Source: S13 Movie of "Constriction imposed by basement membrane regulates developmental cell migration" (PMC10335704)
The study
The authors live-image cultured Drosophila egg chambers to test whether mechanical properties of the surrounding layers (basement membrane, follicle cells, nurse cells) have any influence on how the border cells, a small cluster of follicle cells, migrate between the nurse cells to the oocyte.

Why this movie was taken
To manipulate the follicle cells directly. Abi RNAi is used because Abi loss removes actin networks in follicle cells and Abi had been linked to their cortical tension. Top panel: control (tslGFP; tjGal4). Bottom panel: tslGFP; tj>AbiRNAi, Abi knocked down in all follicle cells; tjGal4 is also active in the border cells. Green is tslGFP, which labels border cells and a group of posterior follicle cells. Confocal z stacks; the printed clock runs from 00:00 to 03:52 h over 59 frames (about 4 min per frame). The lower panel is blank in the last frame; the paper does not say why. Scale bars 20 µm. Anterior appears to be left.

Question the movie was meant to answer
Does depleting Abi in the follicle cells change border cell migration, including its speed, compared with control?

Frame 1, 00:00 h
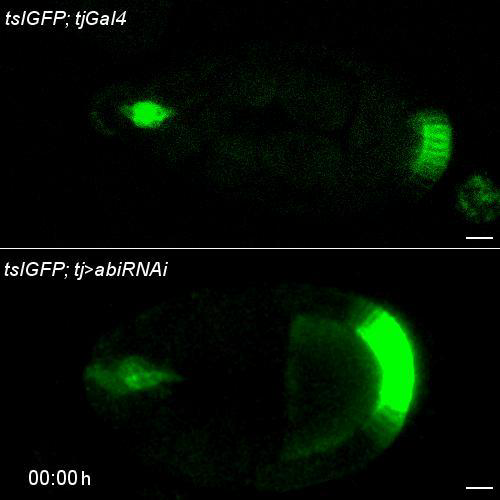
A stage 9 *Drosophila* egg chamber is beginning border cell migration. In such chambers, polar cells at the anterior tip secrete Upd, and JAK/STAT signalling turns neighbouring follicle cells into motile border cells. The border cells carry the polar cells between the giant nurse cells to the oocyte, guided by PVR and EGFR ligands. The cluster pulls with Rac-driven, actin-rich protrusions gripping nurse cells through E-cadherin, and it must wedge those cells apart inside a chamber held by follicle epithelium and basement membrane. Abi belongs to the WAVE complex, which activates Arp2/3, so its knockdown should strip actin from the follicle cells and perhaps alter their cortical tension. Because tjGal4 also acts in border cells, any migration change could arise within the cluster itself.

The control cluster is compact, with short tapers front and back, and a dark gap suggests it has just left the anterior tip. The Abi RNAi cluster still reaches the tip and stretches a long, tapered protrusion posteriorly, so it is probably still delaminating and can evidently extend forward. tslGFP also marks the posterior follicle cells capping each oocyte. The knockdown chamber is rounder, with a seemingly shorter path to its oocyte, so speed will compare better than arrival time.

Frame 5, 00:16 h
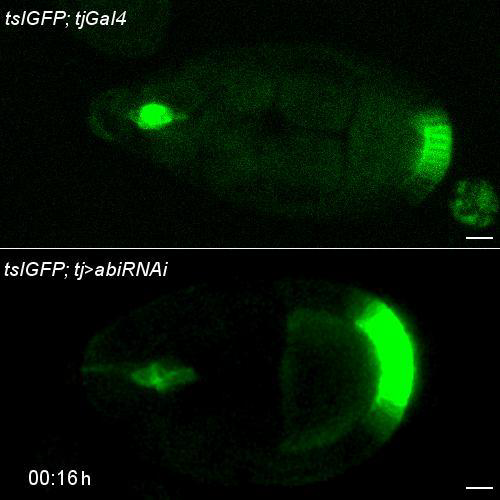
The Abi RNAi cluster is pulling out of the anterior epithelium and moving its cell bodies forward between the nurse cells. Its broad rear attachment thins to a fine strand still reaching the anterior tip, so detachment is incomplete. The bodies advance roughly 15 µm and the front about 10 µm, and the pointed leading end becomes blunter, as if the cells are filling space the protrusion had opened. In border cells generally, myosin contraction and release of rear adhesions drive this step. The lingering tether suggests slow adhesion release, though wild-type clusters can also stretch while delaminating.

The control cluster, clear of the anterior follicle cells, moves only about 5 µm. It stays rounded, and its front taper refines into a thin protrusion probing posteriorly.

Abi knockdown therefore does not block early movement, and the cluster is covering more ground here. Release from the epithelium could inflate that difference, so it is not yet a fair comparison of migration speed.

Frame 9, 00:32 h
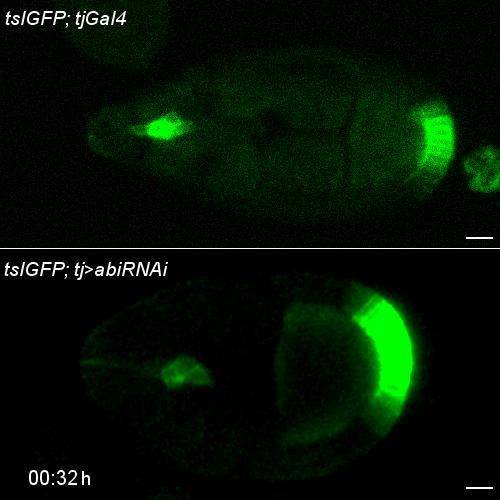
The Abi RNAi cluster is advancing by pulling its rear in. The back of its cell bodies moves about 20 µm posteriorly and the front about 12 µm, so the cluster shortens and gathers into a rounder group with visible cell outlines. Its blunt leading edge sharpens again late in the interval, probably as a new lead protrusion forms. The strand to the anterior tip persists but fades near the cluster, so any remaining tether is clearly not restraining the bodies, weakening the earlier idea that slow adhesion release matters here.

The control cluster's protrusion first thickens, then the bodies move into it. They gain only about 5–8 µm, while the front barely advances and a tail stretches behind.

The Abi RNAi bodies now average roughly 1 µm/min, about twice control. Softer follicle cells might ease passage, but Abi loss within the border cells, or simple chamber-to-chamber variation, could also explain this. Evidently the cluster retains enough actin activity to move.

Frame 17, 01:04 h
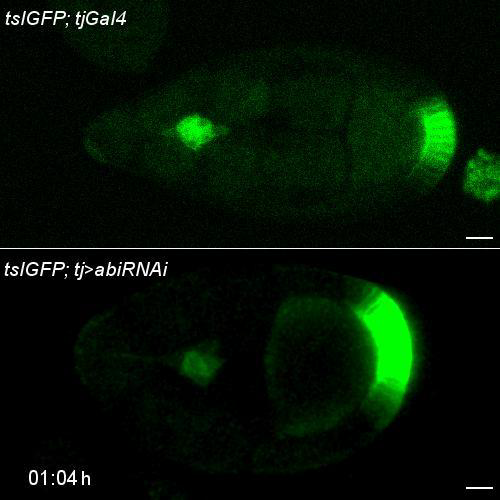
The control cluster enters a faster phase, while the Abi RNAi cluster slows, reversing the earlier speed difference. The control bodies advance about 22 µm (roughly 0.7 µm/min) and round up behind a slender lead protrusion. A second, off-axis protrusion appears midway and then disappears as the forward one persists; in border cells generally, Rac activity and E-cadherin-based communication favour one leader.

The Abi RNAi bodies gain only about 12 µm. Their front nearly stalls for the first 15 minutes, then creeps on as the single point gives way to a broad, angular front, perhaps because cells are rearranging or changing leaders. The rear strand fades near the anterior tip, although it could be leaving the imaged depth.

The oocyte boundary also shifts roughly 7 µm anteriorly, so the cluster's remaining gap shrinks faster than it migrates. The earlier twofold advantage therefore probably reflected detachment and rear retraction in part, and was not a sustained effect of Abi loss.

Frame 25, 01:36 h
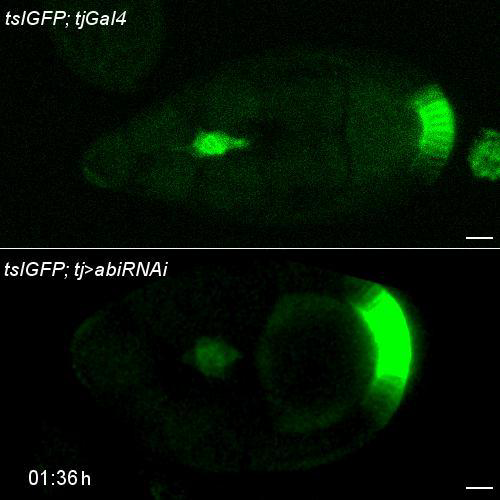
Both clusters now advance at nearly the same modest pace. Relative to its chamber, which is tilting, the control cluster gains about 13 µm (roughly 0.4 µm/min), slower than in the interval before.

The control cluster moves in two steps. Its bodies first catch up with a short, blunt front, then nearly pause while a lead protrusion extends about 10 µm posteriorly. The bodies narrow, probably squeezing between nurse cells, and a trailing tail sharpens and then fades, consistent with rear retraction.

The Abi RNAi bodies gain about 11 µm, mostly in the first half. Their front becomes a single short point, and the tether dwindles to a short rear taper, suggesting complete release. The cluster lacks the control's slender protrusion; reduced Arp2/3 activity within it could explain this, but its dimmer tslGFP might hide thin extensions.

The oocyte boundary moves another 7 µm anteriorly, leaving the Abi RNAi front only about 13 µm away. Abi knockdown confers no speed advantage here.

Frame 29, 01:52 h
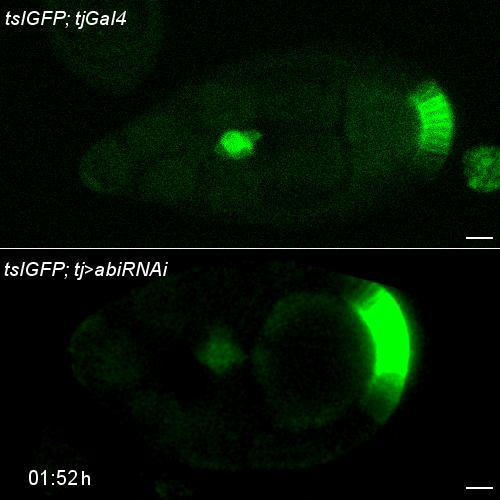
The control cluster is cashing in its lead protrusion, moving its cell bodies into the path that protrusion opened. The bodies advance about 15–16 µm (roughly 1 µm/min) while the front gains only 10 µm, so the slender extension shortens and thickens and the cluster rounds up. It then ends in a short, angled protrusion, perhaps following a different nurse cell junction. This fits myosin-driven contraction and rear release following E-cadherin-based grip, though neither is labelled.

The Abi RNAi cluster slows to about 4–5 µm (0.3 µm/min), so the matched pace I noted did not last. Its rear taper retracts while one flank rises to a point, giving a diamond shape; cells may be rearranging or probing sideways between nurse cells. Wild-type clusters make little forward progress while their cells rotate [PMC5382290], so weaker Arp2/3 activity is not the only explanation. The oocyte boundary creeps another 2–3 µm anteriorly, roughly halving the gap to about 6 µm.

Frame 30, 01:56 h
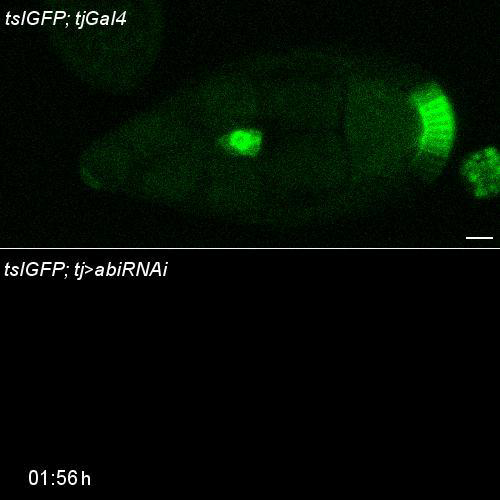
The control cluster finishes moving its cells into the space its angled protrusion had opened. The bodies advance about 4–5 µm (roughly 1.1 µm/min, as in the previous interval) while the front barely moves. The slender protrusion becomes a broad, blunt face, and a short taper is drawn out behind. The leading cell probably kept its grip while the followers caught up, with rear retraction lagging. About 60 µm still separates the cluster from the oocyte.

The Abi RNAi panel goes blank, which is missing imaging and not loss of tslGFP or cell death. That cluster was last seen about 6 µm short of the oocyte, so arrival is not shown.

Summing my estimates to 01:52, the bodies moved about 60–65 µm in each chamber, averaging 0.55–0.6 µm/min. In this pair, Abi knockdown neither blocks migration nor clearly changes its average speed. However, one chamber per genotype, differing starting stages and knockdown within the border cells themselves could hide opposing effects.

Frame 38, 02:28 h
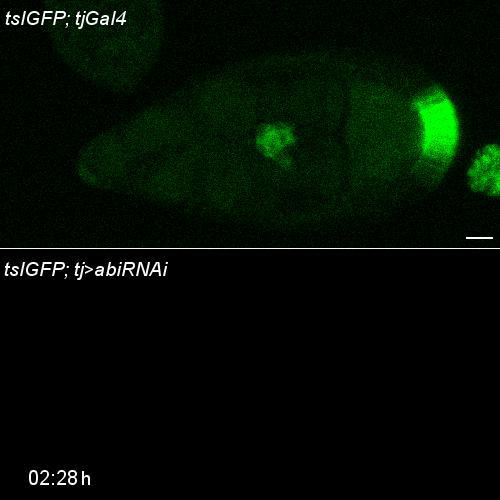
The control cluster keeps migrating while two of its sides compete to lead. Its bodies advance about 24 µm at a fairly even 0.75 µm/min, with no long pause, and its front now lies about 40 µm from a nearly stationary oocyte boundary. The rear taper retracts early, the cluster rounds up, and individual cell outlines appear. From about 02:12 it extends a short point along the dark seam between nurse cells leading to the oocyte, plus an oblique protrusion from its flank. Unlike the earlier transient side extension, this one lasts at least 16 minutes and thickens, yet the bodies keep following the seam, so it is not steering them.

The cells are probably probing a junction where several nurse cells meet, with leadership not yet settled. tslGFP dims in the cluster while posterior follicle cells brighten, suggesting tumbling or a depth change more than general bleaching.

With the Abi RNAi panel still blank, this adds no genotype comparison.

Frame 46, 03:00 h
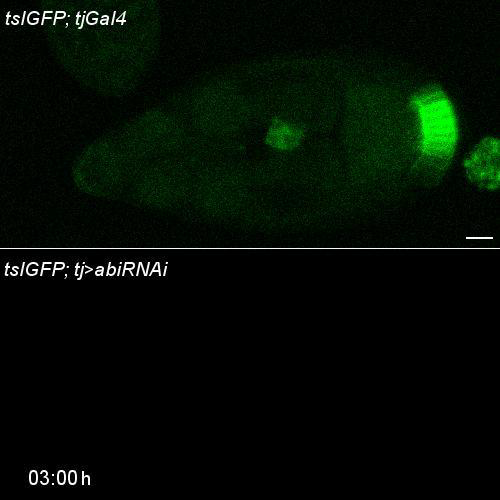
The control cluster stalls, withdraws both competing protrusions, then rebuilds its front. At 02:32 its two points still persist. By 02:40 both are gone and the cluster is a compact ball, which barely advances until 02:48. Around 02:56 a short new point faces the oocyte, a smaller one rises from the flank opposite the lost protrusion, and the bodies move again. Net progress is only about 7 µm (roughly 0.2 µm/min), mostly in the last 12 minutes.

The old flank extension therefore did not win leadership. Border cells elsewhere can rotate with little forward progress [PMC5382290], so the cluster is probably resetting its polarity, perhaps where nurse cell junctions meet and guidance signals pull less one-sidedly. Protrusions leaving the imaged depth could mimic part of this, since tslGFP also dims. From about 02:40 a tiny fluorescent spot is visible roughly 10 µm behind the cluster, in the path it has vacated, and stays put; it may be a membrane fragment shed by the rear.

The oocyte boundary edges about 3 µm anteriorly, leaving a gap near 27 µm. A cluster with normal Abi can thus pause in mid-path, so a slow spell alone is not evidence of an Abi defect.

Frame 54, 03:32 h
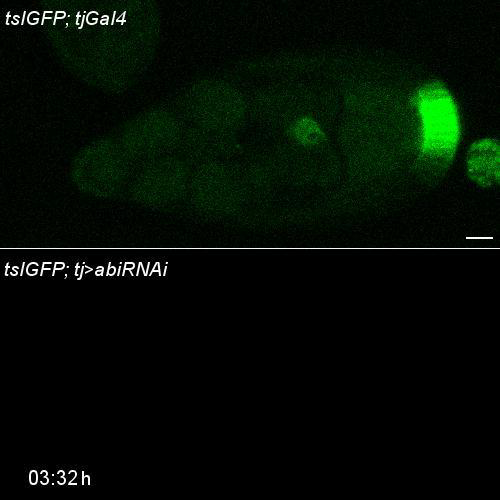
The control cluster has settled on one side to lead and resumed migrating, so the stall was a temporary reset. The flank protrusion is withdrawn by about 03:04, leaving a single short point toward the oocyte. That point blunts around 03:12–03:16 while the front creeps at about 0.4 µm/min, then re-forms from 03:20 as the front speeds up to roughly 0.7 µm/min. The bodies gain about 16–18 µm overall (0.5–0.55 µm/min), following closely without a long extension. Probably the leading side suppresses rival Rac activity, as in other border cell studies, while contact with nurse cells gives it traction.

A round, tslGFP-poor area appears near the leading edge by 03:28 and persists. It could be a nucleus, vacuole or weakly expressing cell brought into view as the cluster rotates; the label cannot tell.

The oocyte boundary barely shifts, so migration itself closes the gap to about 10 µm. The fluorescent spot left in the vacated path does not follow the cluster, as expected of something detached from it.

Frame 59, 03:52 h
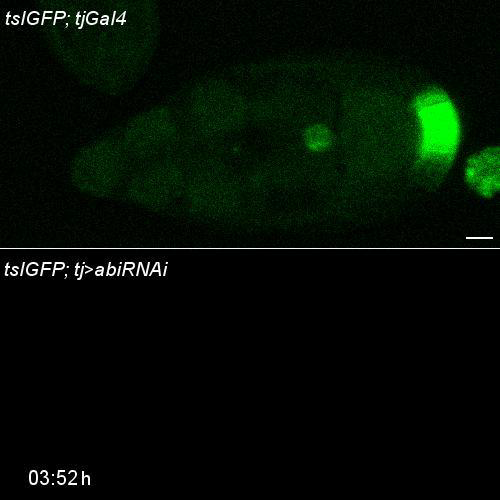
The control cluster is completing its approach to the oocyte, rounding up as its rear draws in behind a nearly spent front. The bodies advance about 8 µm (0.4 µm/min), mostly before 03:48, while the front gains about 5 µm. The single lead point shortens and merges into a smooth ball. The oocyte boundary stays put, so the cluster's own movement narrows the gap to roughly 4–5 µm; contact is imminent but not clearly shown. As nurse cell junctions run out, the leader probably has little room to extend, and contraction compacts the followers behind it.

The tslGFP-poor area fades in and out and is gone by the end, favouring rotation or a focal shift over a lasting vacuole. Because this cluster slows near the oocyte, the Abi RNAi cluster's late slowing needs no Abi-specific cause.

The control bodies have covered about 120 µm at roughly 0.5 µm/min, close to the Abi RNAi average. The control takes longer largely because its path is longer, so this pair offers no clear evidence that Abi depletion changes migration speed.

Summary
Border cells are follicle cells that carry the polar cells between the nurse cells to the oocyte. In other work, guidance receptors activate Rac and Arp2/3 actin, protrusions grip nurse cells through E-cadherin, and myosin retracts the rear.

The control cluster, already free at 00:00, repeats a cycle: it extends a lead protrusion, moves its cell bodies forward, then retracts its rear. It advances to 02:28 while a side protrusion competes for the lead, stalls as a ball around 02:40–02:48, rebuilds one leading side and ends rounded, about 4–5 µm from the oocyte, at 03:52.

The Abi RNAi cluster starts attached to the anterior epithelium. Its bodies advance quickly until about 00:32 while the rear thins to a tether, still visible at 01:04. It then slows as the oocyte boundary moves anteriorly to meet it, and lies about 6 µm away at 01:52. Its panel is blank from 01:56, so neither cluster clearly shows contact.

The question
Partly. Abi depletion does not block migration: the cluster detaches and nearly reaches the oocyte by 01:52, about twice as early as control. A sustained speed increase is not clear. From 00:00 to 01:04 the Abi RNAi bodies cover about 50 µm against 35 µm. From 01:04 to 01:52 they cover about 15 µm against 30 µm, so both average roughly 0.6 µm/min over that span; the control averages about 0.54 over its whole journey. Another tj control from the same paper (S1 Movie) also covers about 64 µm in its first 112 minutes. The early Abi RNAi advantage includes rear retraction, and the initial gap was shorter (about 80 against 130 µm). A modest true acceleration remains possible. With one chamber per genotype, unmatched starts and tjGal4 active in border cells, follicle cell mechanics cannot be isolated.

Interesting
1. The Abi RNAi chamber is rounder (length/width about 1.6, against 2.1 in control), which may shorten the migration path. In other work, SCAR/WAVE drives follicle cell rotation [PMC7961075], and an Abi mutant that lacks the WIRS-binding surface sometimes gives round chambers that fail to rotate. Yet a Fat2 mutant chamber that cannot rotate still elongates [PMC11829772], so lost rotation alone may not explain the shape. The shape difference is clear here, its cause uncertain. Test: start knockdown after rotation ends, and compare shape, path length and speed in stage-matched chambers.

2. The Abi RNAi oocyte boundary moves about 24 µm anteriorly by 01:52 and becomes rounded, while this control's boundary moves only about 2 µm in that time. This need not be an Abi effect: the S1 control boundary moves about 17 µm in the same time. The chambers may differ in stage, since the Abi RNAi oocyte already takes up more of its chamber at 00:00 (roughly 40% of the length against 27%). Test: measure oocyte volume in 3D and boundary tension by laser ablation in stage-matched chambers.

3. The Abi RNAi cluster keeps a long rear tether and later lacks the control's slender lead protrusion. Abi may act within border cells on protrusion and release. Confidence is low, because its tslGFP is dim. Test: deplete Abi only in border cells, with membrane and F-actin markers.

